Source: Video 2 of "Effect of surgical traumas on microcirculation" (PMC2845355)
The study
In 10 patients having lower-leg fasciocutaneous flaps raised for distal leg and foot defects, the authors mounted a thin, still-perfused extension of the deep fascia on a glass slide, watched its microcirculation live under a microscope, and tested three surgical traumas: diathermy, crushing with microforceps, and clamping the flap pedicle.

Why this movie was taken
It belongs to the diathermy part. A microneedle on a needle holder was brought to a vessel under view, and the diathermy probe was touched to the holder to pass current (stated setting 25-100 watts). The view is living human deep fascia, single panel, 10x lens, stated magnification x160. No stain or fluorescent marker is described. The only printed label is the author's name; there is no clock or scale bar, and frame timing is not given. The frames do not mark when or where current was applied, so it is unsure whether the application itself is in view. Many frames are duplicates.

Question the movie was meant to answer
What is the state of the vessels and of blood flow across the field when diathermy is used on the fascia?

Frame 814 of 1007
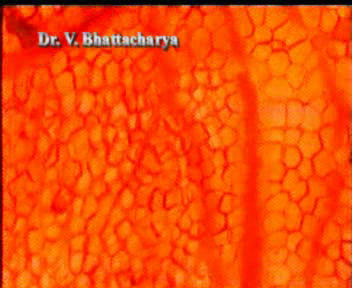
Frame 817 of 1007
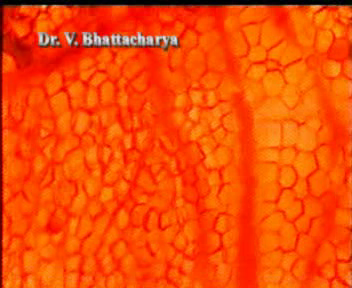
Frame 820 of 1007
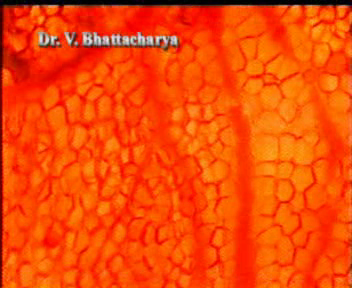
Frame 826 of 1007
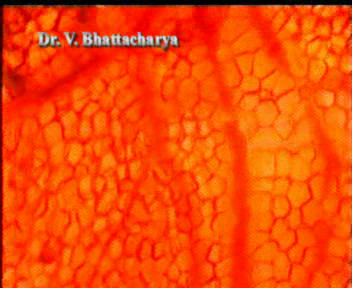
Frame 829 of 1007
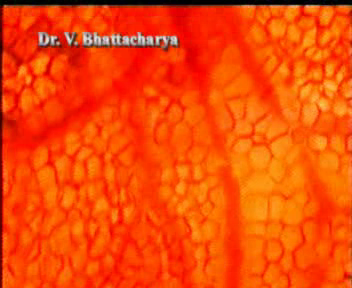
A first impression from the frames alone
A pale zone of large, square adipocytes spans the gaps in two neighbouring vessels. Seen: the fat cells at the level of both gaps look larger, squarer and paler than the polygonal cells farther down, and most clefts between them are fainter. The two vessel gaps and this fat therefore form one zone. Inference: the zone could be compressed or coagulated, with blood excluded from capillaries and larger vessels together, which a spasm ring in one vessel would not explain. Alternatives are a fat lobule overlying both vessels, a naturally vessel-poor lobule, or focus. At least one crisp dark cleft remains inside, so capillary emptying is not complete. The state is already present on arrival.

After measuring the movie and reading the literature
Pale fat beside paired vessel gaps looks ordinary
A paler patch of fat does lie beside two pale stretches of neighbouring vessels, but its cells are no larger or squarer than those farther down the same strip, and this file appears to be the study's clamping recording rather than its electric-current one, so no burn is needed to explain it.

Cause cannot be tested here: the tissue is never seen beforehand, and there is no depth or histology. Everything below describes one field.

The first reader saw a pale patch of large, square fat cells joining gaps in two neighbouring vessels and suggested compression or coagulation.

The vessel part holds. In a mosaic, the narrow main vessel drops from an optical density near 0.9 to 0.18 above its shoulder, continues as a thinner, paler strand and rejoins a branch point; the vessel on its right fades at a similar level and recovers. The main gap is fixed to the tissue over frames 811-841.

The fat part holds only in part. Against the same lane farther down, the 17 zone cells are paler (13 of 17 brighter than every lane cell) and their clefts fainter (16 of 17 below the lane median). They are neither larger (364 against 385 square pixels) nor squarer (0.73 in both), in 12 of 12 segmentation settings. They look large beside small-celled lobules, but upper-left fat has the same cell size and cleft depth. Position matching shows that the pallor is not only illumination. It is one-sided: 3 of 19 cells across the main gap reach the zone's lower quartile. Against my reading, clefts there are as faint as in the zone in the mosaic, so patchy emptying of capillaries is not excluded.

The setting argues against heat. By eye, Figure 4(a), under clamping, shows the same vessel, cells and passing notch as frames 361-365. The other files fit a mix-up of numbers: movie 03 matches the diathermy tear of Figure 2b, movie 01 the bleeding of Figure 3c, and movie 04 shows a needle, bubbles and debris. No needle appears in 72 scanned frames here. I infer that this is the clamping recording. Column gaps travel down the larger vessel at 1.0-1.9 pixels per frame. A short-window test finds that flow in 7 of 7 early windows, but finds none in the narrow vessel, which may be still or evenly filled. Stoppage is not shown.

The best reading, about 72%, is ordinary anatomy: a strip of fat with little blood between its cells, between branches that are poorly filled, thinner or deeper. Compression or local non-perfusion has 14%, focus 12%, coagulation 2%.

The paper reports discontinuous blood columns under clamping and nothing about the fat. Lobular fat and fat along fascial vessels are known. The useful by-product is the probable mislabelling of the videos.

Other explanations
1. Coagulated or heated zone: about 2%. For: pale, fainter clefts. Against: Figure 4a match to clamping, no needle in 72 of 72 scanned frames, no char, normal cell size.
2. Locally compressed or unperfused, bloodless zone: about 14%. For: both vessel minima lie within about 40 px in height, clefts fainter in the zone and also across the main gap in the mosaic, no flow signal detected in the narrow vessel. Against: cell size and shape unchanged, pallor one-sided, dark clefts remain, equally faint clefts in upper-left fat away from the gaps.
3. Focus or depth as the main cause of faint clefts: about 12%. Illumination alone fails, since lane brightness stays 117-119 across field positions while the zone stays paler at matched height; a defocus difference was not separately measured and could lower cleft contrast.
4. Freely moving plasma gap: rejected for the shoulder, which stays fixed for 30 frames, whereas gaps in the larger vessel move at 1.0-1.9 px/frame. A stalled gap remains possible within readings 1 and 2 of the vessel part. The short-window flow test finds flow in the larger vessel in 7 of 7 windows from frame 41 to 477 (correlation 0.62-0.76; fat at most 0.10) but gives 0.13 in the narrow vessel at frames 785-801, beside 0.10 in fat. This means stopped flow or an evenly filled column with nothing to track; it cannot separate the two.

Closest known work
Nearest: PMC2845355 (opened): clamping gives slowing flow, microclots and discontinuous blood columns in the same preparation; same: pale interruptions of vessels; differs: nothing on fat cells or paired gaps. Left as new: only the description of paler, faint-clefted fat beside the gaps in one field, without a shown cause. PMC9702360 (opened, passages): adipocytes in rat superficial fascia lie along vessels; differs: rat, fixed tissue, no flow or injury. PMC6560121 (opened, passages): human fat is organised in lobules with fibrous septa; differs: no live vessels, and the passages read do not report cell size by lobule. PMC3010771 (opened, passages): histology of human leg deep fascia vessels; no matching zone. No opened paper shows this exact appearance; 'already known' refers to lobular fat along vessels and to discontinuous columns under clamping.

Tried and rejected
Phase correlation call failed on an argument and was rewritten. 'Larger' and 'squarer' than the lane below rejected in 12 of 12 segmentation settings each. Illumination gradient alone rejected by position matching. Freely moving plasma gap rejected for the shoulder, with the larger vessel as positive control. A claim that the whole zone stops at the main vessel was narrowed to pallor only, because cleft depth is the same on both sides in the mosaic. A clean slowing to zero was looked for and not shown: 1.65 to about 1.05 px/frame between centres 361 and 481, then 1.45 at 521, with correlation falling to 0.17-0.29 in windows centred at 601-681. The p values treat cells as independent, and regions were hand drawn after seeing the finding.

